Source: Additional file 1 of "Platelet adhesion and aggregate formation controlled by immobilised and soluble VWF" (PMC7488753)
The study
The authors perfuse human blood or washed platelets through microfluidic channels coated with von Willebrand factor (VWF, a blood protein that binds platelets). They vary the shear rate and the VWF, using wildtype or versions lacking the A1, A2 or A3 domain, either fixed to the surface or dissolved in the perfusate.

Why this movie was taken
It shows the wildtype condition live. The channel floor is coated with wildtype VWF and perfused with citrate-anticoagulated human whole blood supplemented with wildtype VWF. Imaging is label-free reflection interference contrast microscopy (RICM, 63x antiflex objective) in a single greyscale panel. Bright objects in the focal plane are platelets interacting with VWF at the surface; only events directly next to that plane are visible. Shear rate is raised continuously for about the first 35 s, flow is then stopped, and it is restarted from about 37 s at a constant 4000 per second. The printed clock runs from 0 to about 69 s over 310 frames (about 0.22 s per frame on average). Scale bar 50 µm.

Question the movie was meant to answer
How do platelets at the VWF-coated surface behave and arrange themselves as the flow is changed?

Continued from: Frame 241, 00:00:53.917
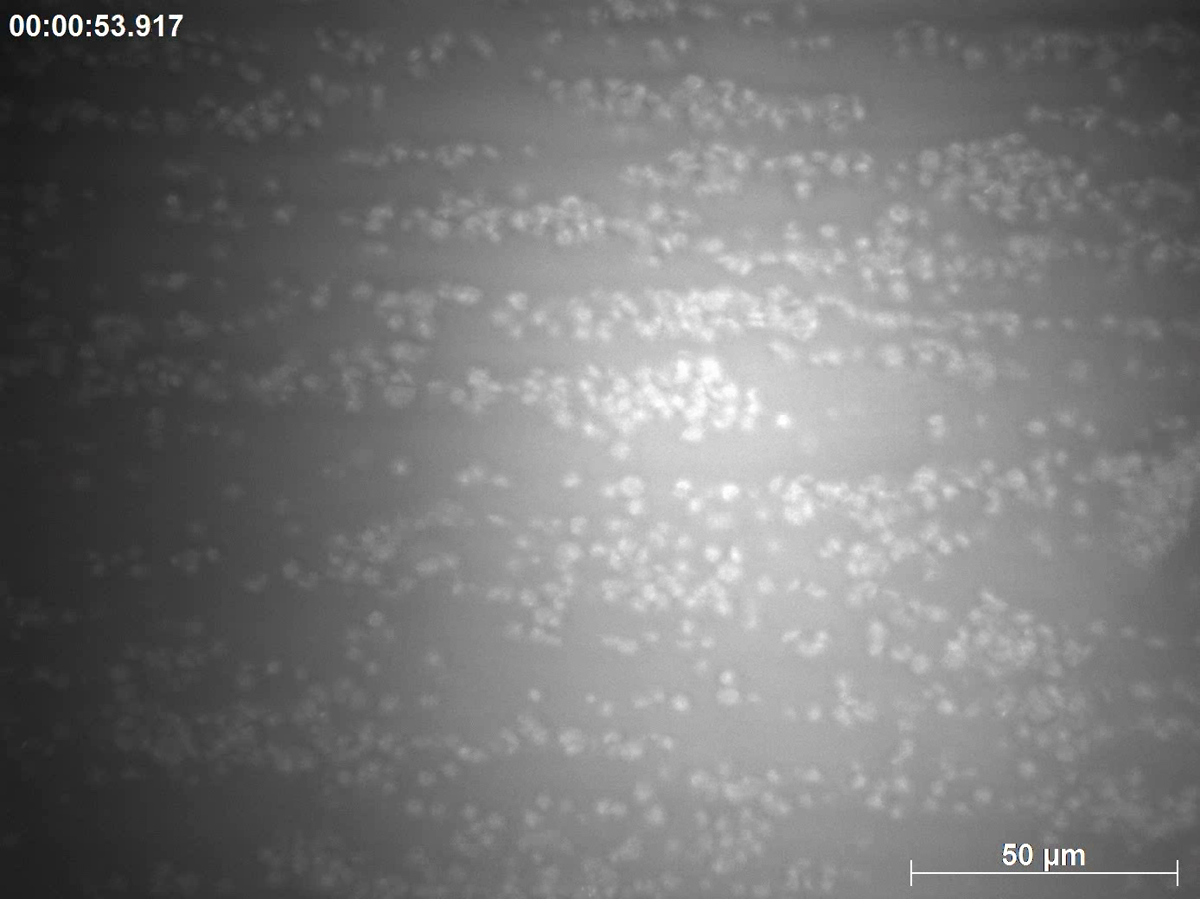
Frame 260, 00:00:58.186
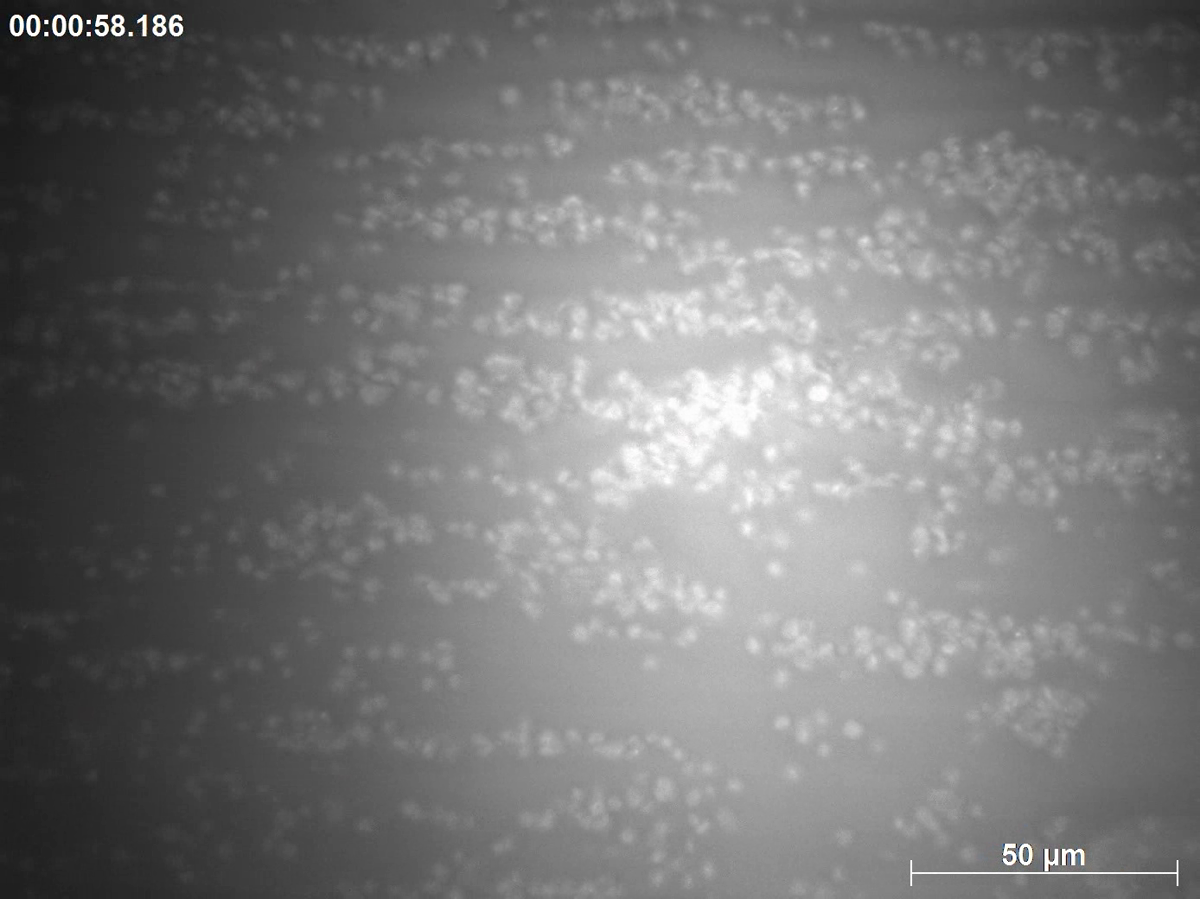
Large-scale aggregate movement now dominates over single-platelet capture. A loose, oblique sheet of many platelets enters from upstream and sweeps about 80 µm downstream at roughly 20 µm/s, far faster than the earlier creep yet far slower than free flow. It slows sharply within the last second as it meets the central cluster and packs into it, the clearest support so far for clusters acting as brakes.

The sheet exchanges cells on its way. The floor upstream of the cluster, bare before, is left carrying scattered platelets, while rows in the sheet's path are rearranged. It probably rolls or slides as A1–GPIbα bonds break behind and form ahead, with dissolved VWF holding its cells together; its shape changes, so these links yield.

Meanwhile many platelets on one flank leave the contact plane between 54.6 and 55.3 s, with only partial recovery, although one compact aggregate there stays anchored. Collective loss therefore also occurs at constant shear.

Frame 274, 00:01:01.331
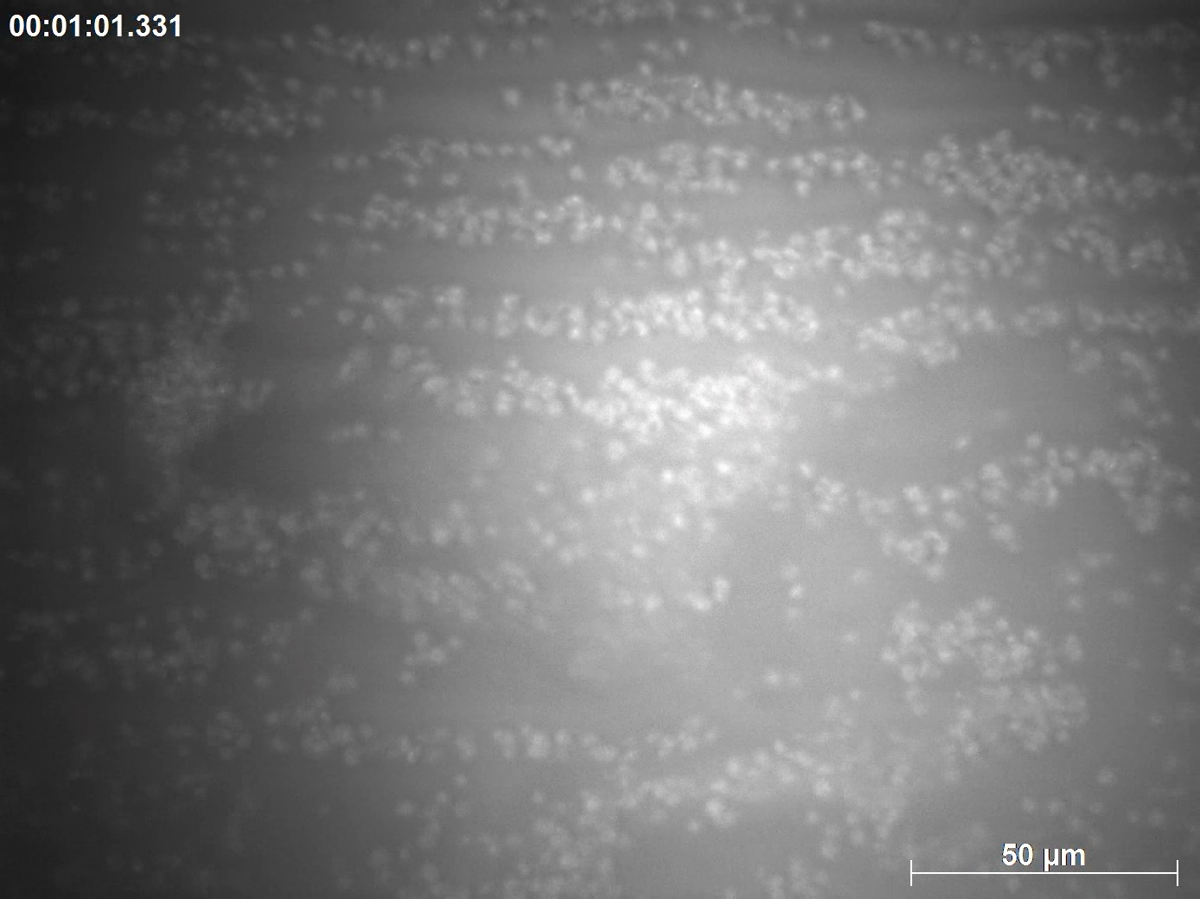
Large, loose platelet aggregates are now rolling or sliding through the array, and one half of the field is being rebuilt while rows in the other half hardly move. A second oblique sheet enters from upstream along the far flank at about 59.5 s. It advances at tens of µm/s, then slows beside the compact aggregate that stayed anchored.

The central cluster brakes only temporarily. Its oblique mass stretches downstream and tears away from about 1:00.0, leaving a flatter, flow-aligned band. The torn-off part runs as a soft, fuzzy body at roughly 100 µm/s, then lodges against rows some 45 µm farther on by 1:00.9, where it slows to about 20 µm/s. Links between its platelets therefore outlast its anchors, and it re-anchors within a second.

During the last half second another soft haze, coming from upstream, spreads over the floor beside the central band while row members beneath it vanish. A loose, multilayered aggregate is probably passing just above the contact plane and lifting them.

A neighbouring band creeps roughly 10 µm downstream, at 3–4 µm/s. At constant shear, loose aggregates probably gather drag faster than A1–GPIbα anchors, while flatter rows share load better. Bare patches upstream show that this adhesion remains reversible.

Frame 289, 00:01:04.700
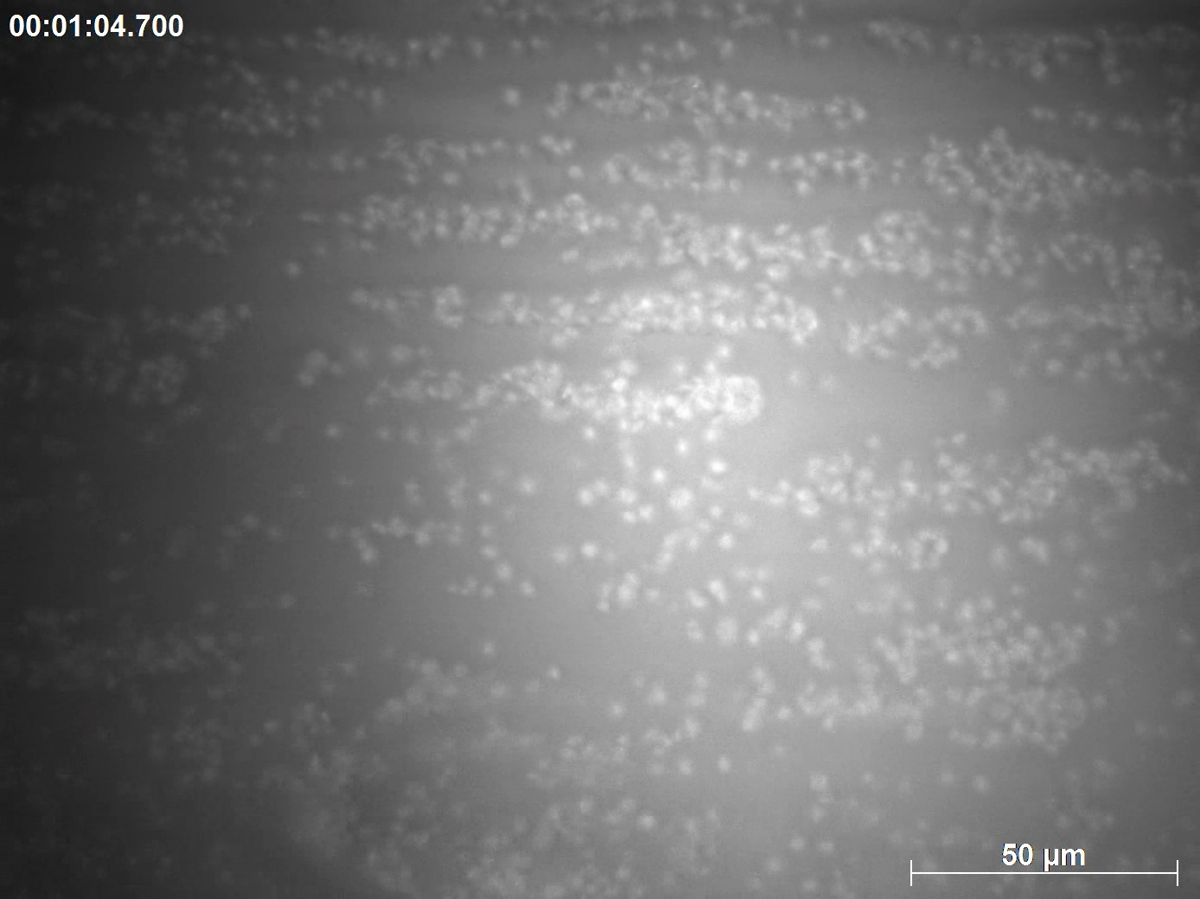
Loose platelet aggregates now strip the floor as they leave it, and capture begins again behind them. Within about 0.2 s of the previous frame, the haze beside the central band has moved far downstream, faster than 100 µm/s, and runs into the fuzzy aggregate already lodged there. The two pack into one dense mass, about 55 µm long by 1:02.0, and the many row members that lay under the haze are gone. The mass then slides on at roughly 25–30 µm/s, and by 1:02.9 it has left the field or the contact plane, dropping only small groups. This supports the sweeping-up I suggested earlier, and shows aggregates growing by collision.

Along the far flank, the oblique sheet slides downstream, slowing from tens of µm/s to roughly 10 µm/s as it thins and sheds platelets.

The central cluster survives as a narrower, flow-aligned band, its upstream end creeping about 5 µm. Beside it, scattered single platelets increase on the cleared floor, so some VWF probably still offers A1 sites. Rows on the opposite flank largely hold, fitting better load-sharing in flat, aligned assemblies.

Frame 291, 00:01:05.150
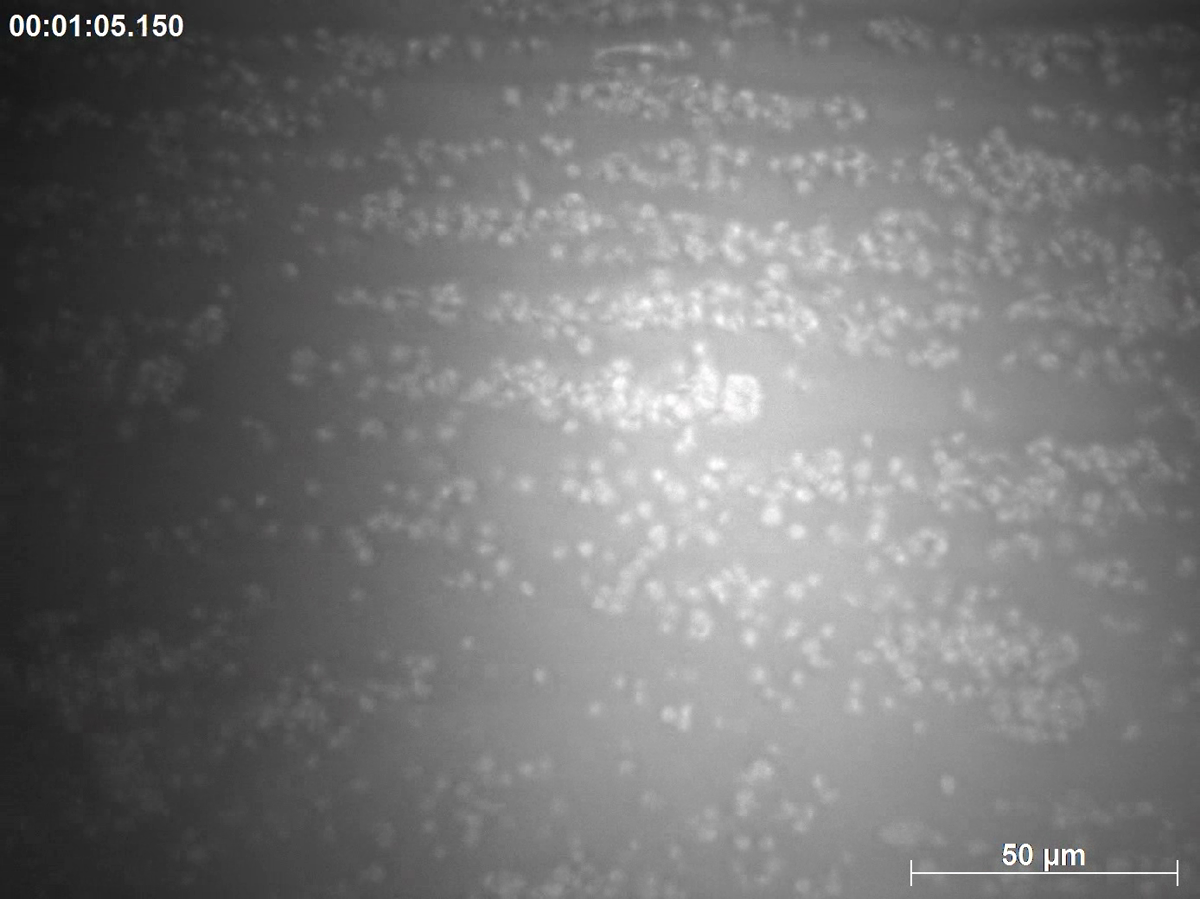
Another stretch of the far flank is stripped within about 0.2 s. At 1:04.925, many platelets in the thinning sheet leave the contact plane as a soft haze covers that side. The haze has cleared by 1:05.150, but the cells below it mostly do not return, leaving a handful of singles and pairs. This fits a loose aggregate passing just above the floor and carrying them off, with masking ruled out for most cells; the aggregate itself is not resolved, so direct detachment of the sheet remains possible.

Loss again follows local anchorage. The loose, upstream part of a band vanishes, while its compact downstream end stays. Upstream on the same flank, a patch of cells brightens after the haze clears, perhaps freshly delivered or simply unmasked.

Near the central cluster, most scattered platelets keep their places. A few new ones, including a bright cell held through both later moments, suggest that capture continues. The opposite-flank rows hold, so drag at 4000 per second alone does not dictate release.

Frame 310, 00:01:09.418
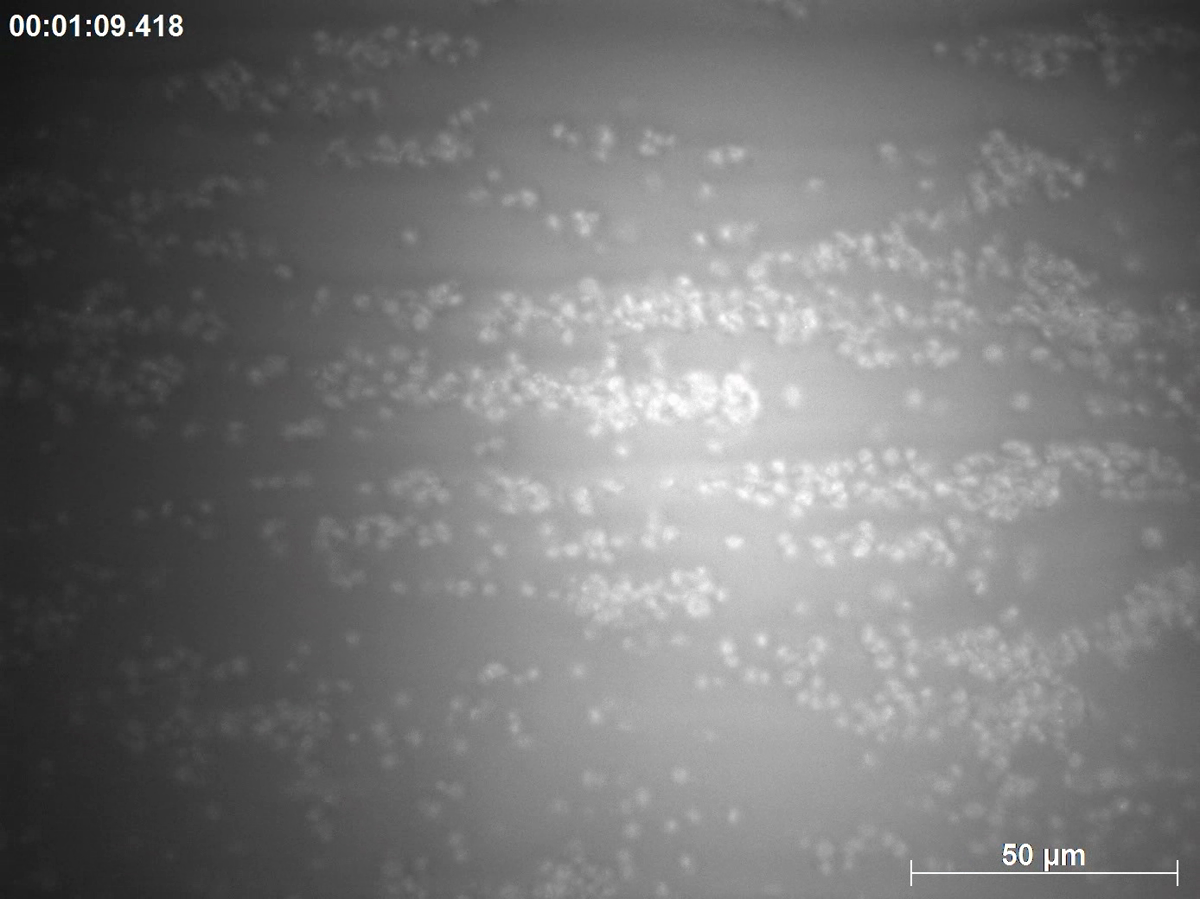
The platelets show again that even well-aligned rows are only provisionally anchored: most rows on the flank I described as holding vanish within about 0.45 s, along with an elongated probable red cell beside them. This corrects my suggestion that flat alignment protects them; linked rows can still fail together at constant shear. At 1:05.374 a soft haze blurs these rows, and by 1:05.6 the floor beneath is bare, the same sequence as on the far flank moments before. A loose aggregate probably swept past just above, though its cells are not resolved and spontaneous anchor failure remains possible. The cleared floor ends obliquely at the compact aggregate, which stays put.

Elsewhere, slower sorting follows. Scattered platelets beside the central band gather into distinct flow-aligned rows and a compact group with emptier lanes between them, while the band's downstream end stays put. New small groups settle on the stripped flank by 1:07.4 and persist, so the VWF coat still captures cells. On the far flank a loose group blurs at about 1:08.1 and largely disperses by 1:08.7, and an oblique band enters at the upstream edge in the last 0.7 s.

Without visible spreading, this fits continual assembly and loss on exchangeable, probably A1–GPIbα, bonds.

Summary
VWF catches platelets from flowing blood. From other work, shear stretches VWF and exposes A1 domains, which bind platelet GPIbα through short-lived bonds; neither VWF nor bonds are visible here. During the ramp, sparse cells and small clusters (0 s) became strings by 3.8 s, dense flow-aligned rows by 12.6 s and wider bands by 21 s. Clusters crept downstream at roughly 0.5–3 µm/s while exchanging members. Groups sometimes left together: around 30 platelets at 7.4–7.6 s, then roughly 150 at a time at 28.5–28.8 s and 34.4–34.6 s, all before the planned stop.

Near that stop, almost the whole array left the contact plane within about 0.2 s (36.169 s). A few dozen platelets were evident at 37.068 s, mostly not where platelets had been before. After probable restart at 37.3 s, capture rebuilt rows and bands at constant 4000 per second by about 54 s, in new places. From then, loose aggregates slid through at tens to 100 µm/s or more, merging with clusters or stripping platelets, while new cells landed. At 1:09.4 the array was still changing. Without visible spreading, weak, exchangeable links fit best.

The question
The movie answers it clearly for behaviour and arrangement, partly for cause. Under flow, platelets form mobile, flow-aligned strings that grow into bands and clusters (0 to 28.531 s). Around the stop most of the array disappears (35.945 to 36.169 s), leaving scattered cells (37.068 s). After restart, strings and larger aggregates form again (37.293 to 53.917 s), then slide, merge and detach (58 s to 1:09.418).

Release is favoured over defocus because the old rows do not return when cells sharpen, and because the new cells and rows occupy different positions. Cells out of plane are invisible. The sequence supports flow-dependent, reversible adhesion, but cannot identify A1–GPIbα bonds or separate surface from dissolved VWF. Actual shear is not displayed.

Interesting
1. Near-total loss around the stop took about 0.2 s and included strongly held cells. Single-molecule work finds VWF recoil and GPIbα release fast enough on flow cessation [PMC5567343]; a pressure transient could contribute, and blood that was still moving probably carried the cells off. The slow red cell that could be followed moved downstream, so no backflow was seen. I am fairly sure of release, unsure of mechanism. Test: slow versus abrupt stops, with pressure recording, fluorescent VWF and tracer beads.

2. Aggregates recruit and strip. A sheet packed into the central cluster (58 s), tore part of it away (1:00), and that part was overtaken by a second mass (1:01.6); haze preceded floor clearance (1:01–1:05.6). Simulations predict that large VWF–platelet aggregates are lifted off the wall and then dissociate [PMC12687593], so drag and lift may make aggregates self-limiting carriers. Sliding and merging are clear; sweeping up is moderately likely. Test: confocal tracking of differently labelled platelets, comparing aggregate height and speed with and without dissolved VWF.

3. Teardrop cells, the clearest about 14 µm long, pointed their tapered ends upstream. One stayed almost fixed from 14.2 s, another slipped about 12 µm first, and they vanished around the stop. They are probably red cells tethered to VWF or platelets. Identity is likely; the tether is a guess. Test: glycophorin A and VWF labelling, A1 blockade and platelet-depleted blood.

